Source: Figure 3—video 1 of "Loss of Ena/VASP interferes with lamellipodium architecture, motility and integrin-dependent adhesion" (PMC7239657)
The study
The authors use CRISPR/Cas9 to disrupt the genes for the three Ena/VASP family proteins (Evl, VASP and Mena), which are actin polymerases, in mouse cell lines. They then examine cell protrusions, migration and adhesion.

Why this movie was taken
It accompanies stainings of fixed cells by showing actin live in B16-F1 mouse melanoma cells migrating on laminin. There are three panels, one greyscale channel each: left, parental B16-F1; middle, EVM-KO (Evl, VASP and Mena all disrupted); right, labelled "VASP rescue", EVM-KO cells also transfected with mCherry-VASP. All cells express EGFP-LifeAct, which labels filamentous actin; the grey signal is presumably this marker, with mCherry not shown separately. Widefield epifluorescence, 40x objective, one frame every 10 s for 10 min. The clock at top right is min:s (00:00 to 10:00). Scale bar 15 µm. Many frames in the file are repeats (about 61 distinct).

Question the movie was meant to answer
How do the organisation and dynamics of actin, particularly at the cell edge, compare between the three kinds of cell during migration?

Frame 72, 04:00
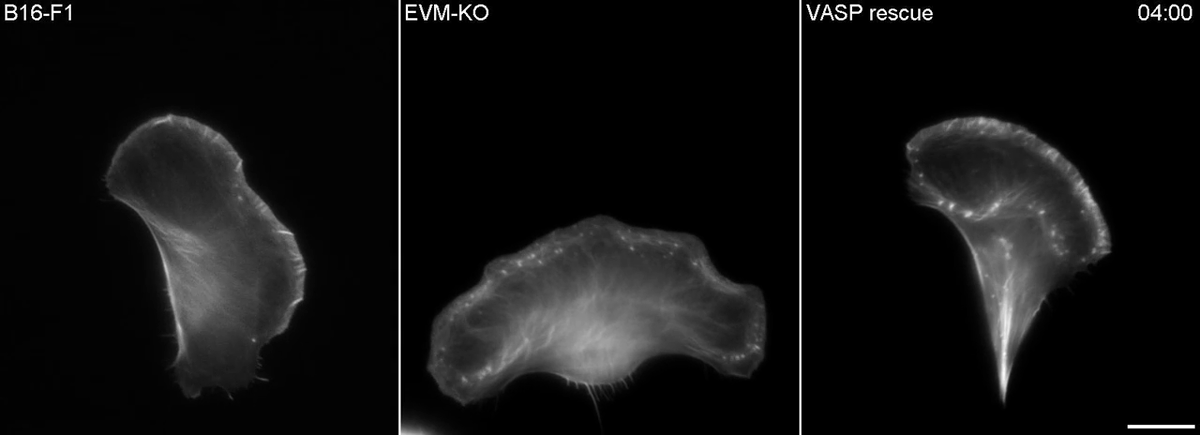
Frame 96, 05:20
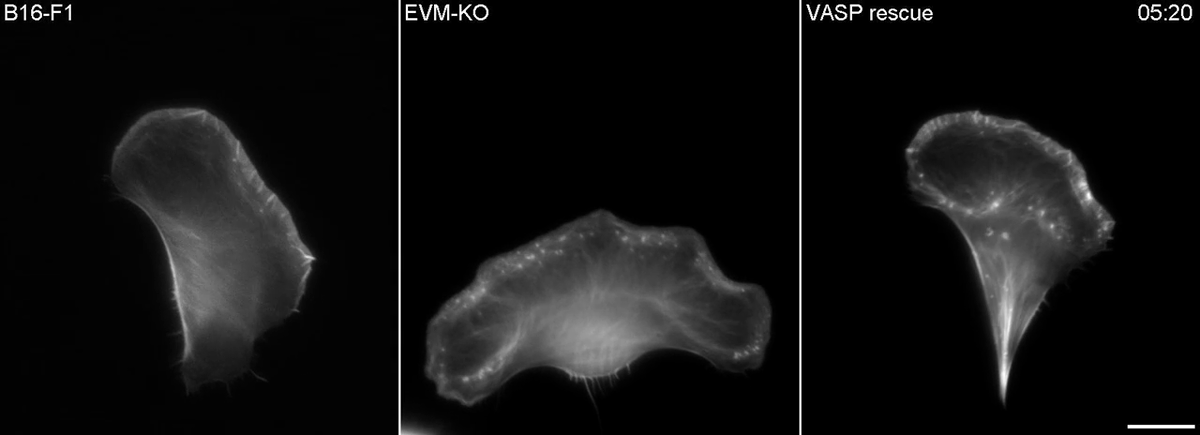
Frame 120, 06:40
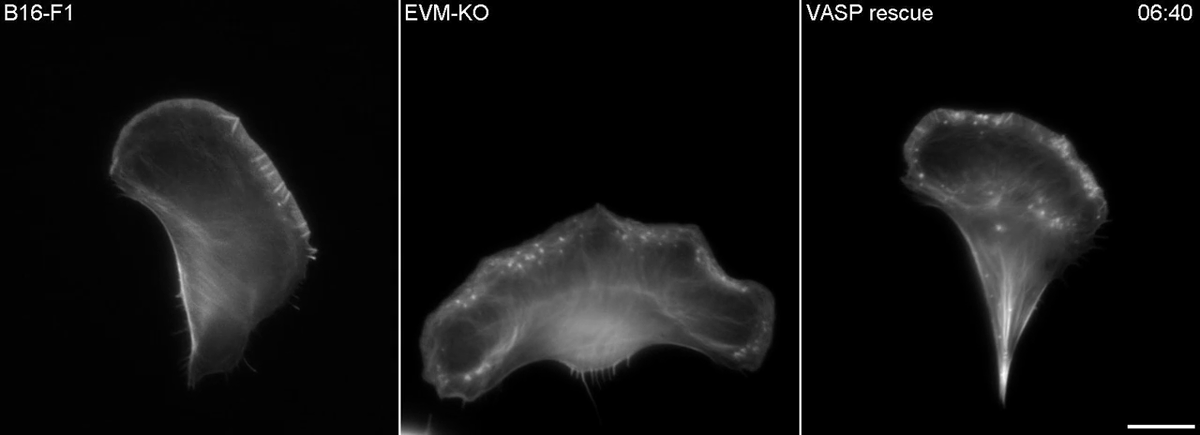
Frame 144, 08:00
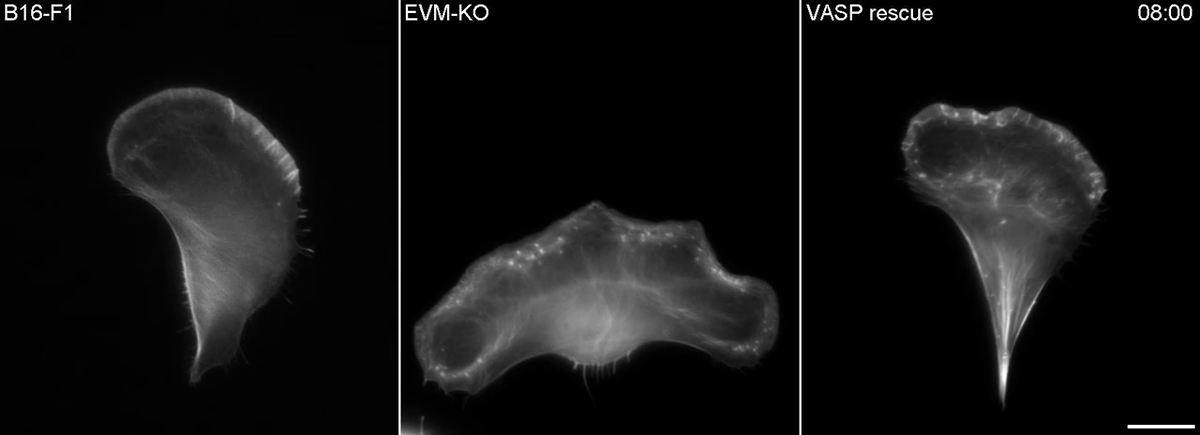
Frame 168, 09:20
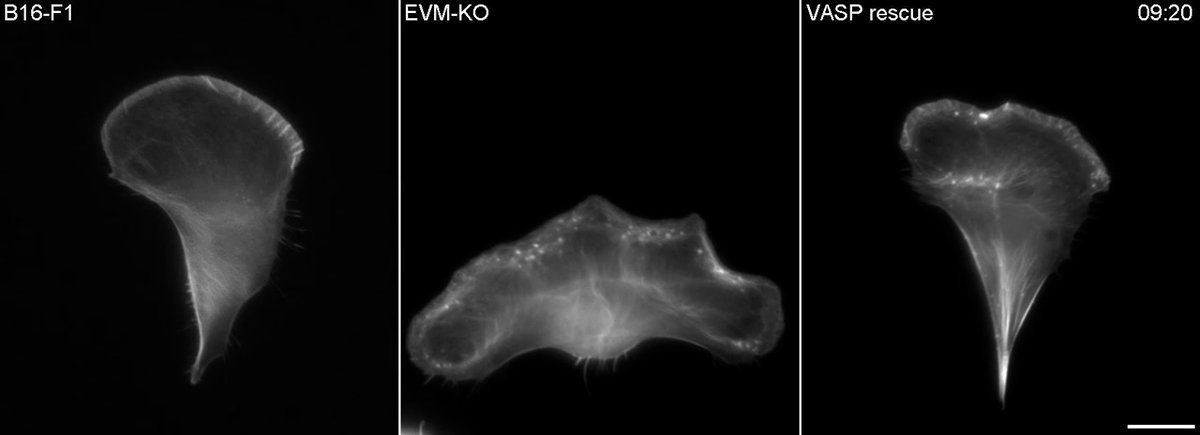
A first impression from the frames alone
The parental edge has a long microspike-free stretch that still protrudes behind a continuous rim. Seen: from about 05:40 the arc swept by the travelling bundle has a smooth, actin-rich rim with almost no microspikes, while a dense comb occupies the other side. The smooth arc keeps advancing, roughly 2-2.5 µm per 80 s by the notes' measurements. The comb side advances faster, but the cell is also turning. Inference: this is an internal comparison at constant genotype. Loss of visible microspikes alone may not explain the slow EVM-KO edge; Ena/VASP activity in the dense rim may matter separately from bundling. The moving bundle may also sweep up or absorb microspikes and leave a cleared zone.

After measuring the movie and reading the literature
Smooth cell edge advances, but slower and thinner
In one normal melanoma cell a bright actin bundle slides along the front and leaves behind an edge with few strong actin spikes; that edge still moves forward, but more slowly and with a thinner, dimmer actin rim than the spiky edge just ahead of the bundle.

Limits first: this is one turning parental cell with one bundle passage. VASP was not imaged in it, actin assembly was not measured by sector, and one of the speed tests did not support a slowdown. No cause can be established.

A migrating melanoma cell pushes forward with a thin actin sheet containing short bundles, the microspikes. The first reader saw an edge behind a travelling bundle that lacks microspikes yet protrudes, and proposed that Ena/VASP in a dense rim supports protrusion separately from bundling.

The smooth stretch is real. Straightening the edge over time shows one bundle sliding about 32 µm between 90 and 420 s, with a nearly empty wedge behind it. Strong microspikes are about five times rarer behind than ahead (0.36 vs 1.75 per 10 µm), but weak peaks hardly differ, and another parental cell shows fine ribs at higher magnification. 'Without prominent microspikes' is the right wording.

The arc advances at 1.4-1.8 µm/min from 360 to 480 s, while the spiky side moves at 2.5-3.3. Turning explains much of this: rigid motion reproduces most of the front's displacement. A plateau difference of about 0.85 µm/min near the bundle remains, possibly affected by a kink there. The smooth rim is about 30% dimmer and 30-40% narrower than the comb rim, so it is continuous but not specially dense.

Several measurements go against a simple link. Speed hardly changed at four of seven fixed sites, those passed from 240 s on; it fell at three. One spike-bearing stretch was slow and another, with a bright rim, retracted.

My preferred account, about 60%, is that the bundle is a large inclined microspike drifting by lateral flow at the border between a vigorous front and a weaker, recently active flank. About three spike tracks converge on it; fusion is inferred. One fascin-labelled parental cell, the only other testable one, has a spike-poor flank that advances and later refills; the speed step was not tested there.

Prominent microspikes are thus not needed for protrusion in these two cells. Whether spikes, or Ena/VASP in the rim, set its speed is untested. The smooth arc outpaces the EVM-KO cell (0.55-0.79 µm/min), but one cell against one.

The source paper reports the between-genotype version. FMNL2/3 work in B16 already links width and velocity, and drifting, merging bundles are known. What is left is a single-cell sector description, of modest interest.

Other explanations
1) Ena/VASP in the smooth rim sustains protrusion independently of bundling (reader's reading). For: smooth arc 1.4-1.8 µm/min vs 0.55-0.79 in the one EVM-KO cell; little speed change at 4 of 7 fixed sites; VASP and Evl form a continuous edge line when re-expressed. Against: smooth arc slower, thinner, dimmer than comb; no VASP channel; different cells compared. About 20%; untested. 
2) Turning: the slow side is simply the pivot side. For: rigid motion explains most displacement. Against: plateau step near the bundle and the rim difference, though the step may be inflated by the kink. About 20% as the main cause of the speed difference; certainly contributes. 
3) Fine microspikes unresolved in the smooth arc. For: low-threshold peaks nearly as common; fine ribs in another parental cell at higher magnification. Against: strong peaks differ about fivefold. About 60% that fine ribs exist; <5% that it explains the loss of strong spikes. 
4) The bundle itself clears spikes by absorbing them. For: converging tracks. Against: no strong spikes near the corner in the still stretch behind the bundle at 90-130 s, and few spikes met. Perhaps 30% as main cause of the clearing (compatible with the preferred account). 
5) Display, codec, drift or bleaching artefact: <2%.

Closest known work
Nearest opened: PMC5364437 (passages). B16 cells without FMNL2/3 have fewer microspikes, narrower and dimmer lamellipodia and slower protrusion, and protrusion velocity correlates with width across cells. Same covariation; differs: between cells and genotypes, not sectors of one cell. 
PMC7296148 (opened, passages): lateral drift, collision and zipper-like fusion of actin bundles in fibroblast lamellipodia; same drift and merging; differs: patterned fibroblasts, no sector protrusion speed. 
PMC7239657 (source, opened): same quantities compared between genotypes. 
PMC10047565 (opened, passages): says microspikes surf along the membrane and that loss of myosin-X abolishes them in B16-F1 (citing another study that my search, a check, did not return; its protrusion data were not read and could already answer the question). 
PMC5923236 (not opened, abstract opening only): heterogeneous protrusion types within one cell edge. 
Left as new: only the single-cell description of a drifting bundle at a border between spiky-fast and smooth-slow sectors.

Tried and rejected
Fixed 10 µm bins mixed turning with sector effects; replaced by bundle-aligned bins, rigid-motion fits and step scans. Step-fit amplitude not taken at face value because of negative steps at neighbouring offsets; plateau difference used. The first fascin kymograph failed from a poor threshold and was redone by rays. Absolute rim intensity was not compared between cells (LifeAct expression and display differ). EVM-KO rim texture was not used as a noise floor because puncta dominate it, so faint ribs and noise cannot be separated at low thresholds. Three literature searches for the myosin-X, keratocyte-VASP and growth-cone lateral-movement papers did not return them.

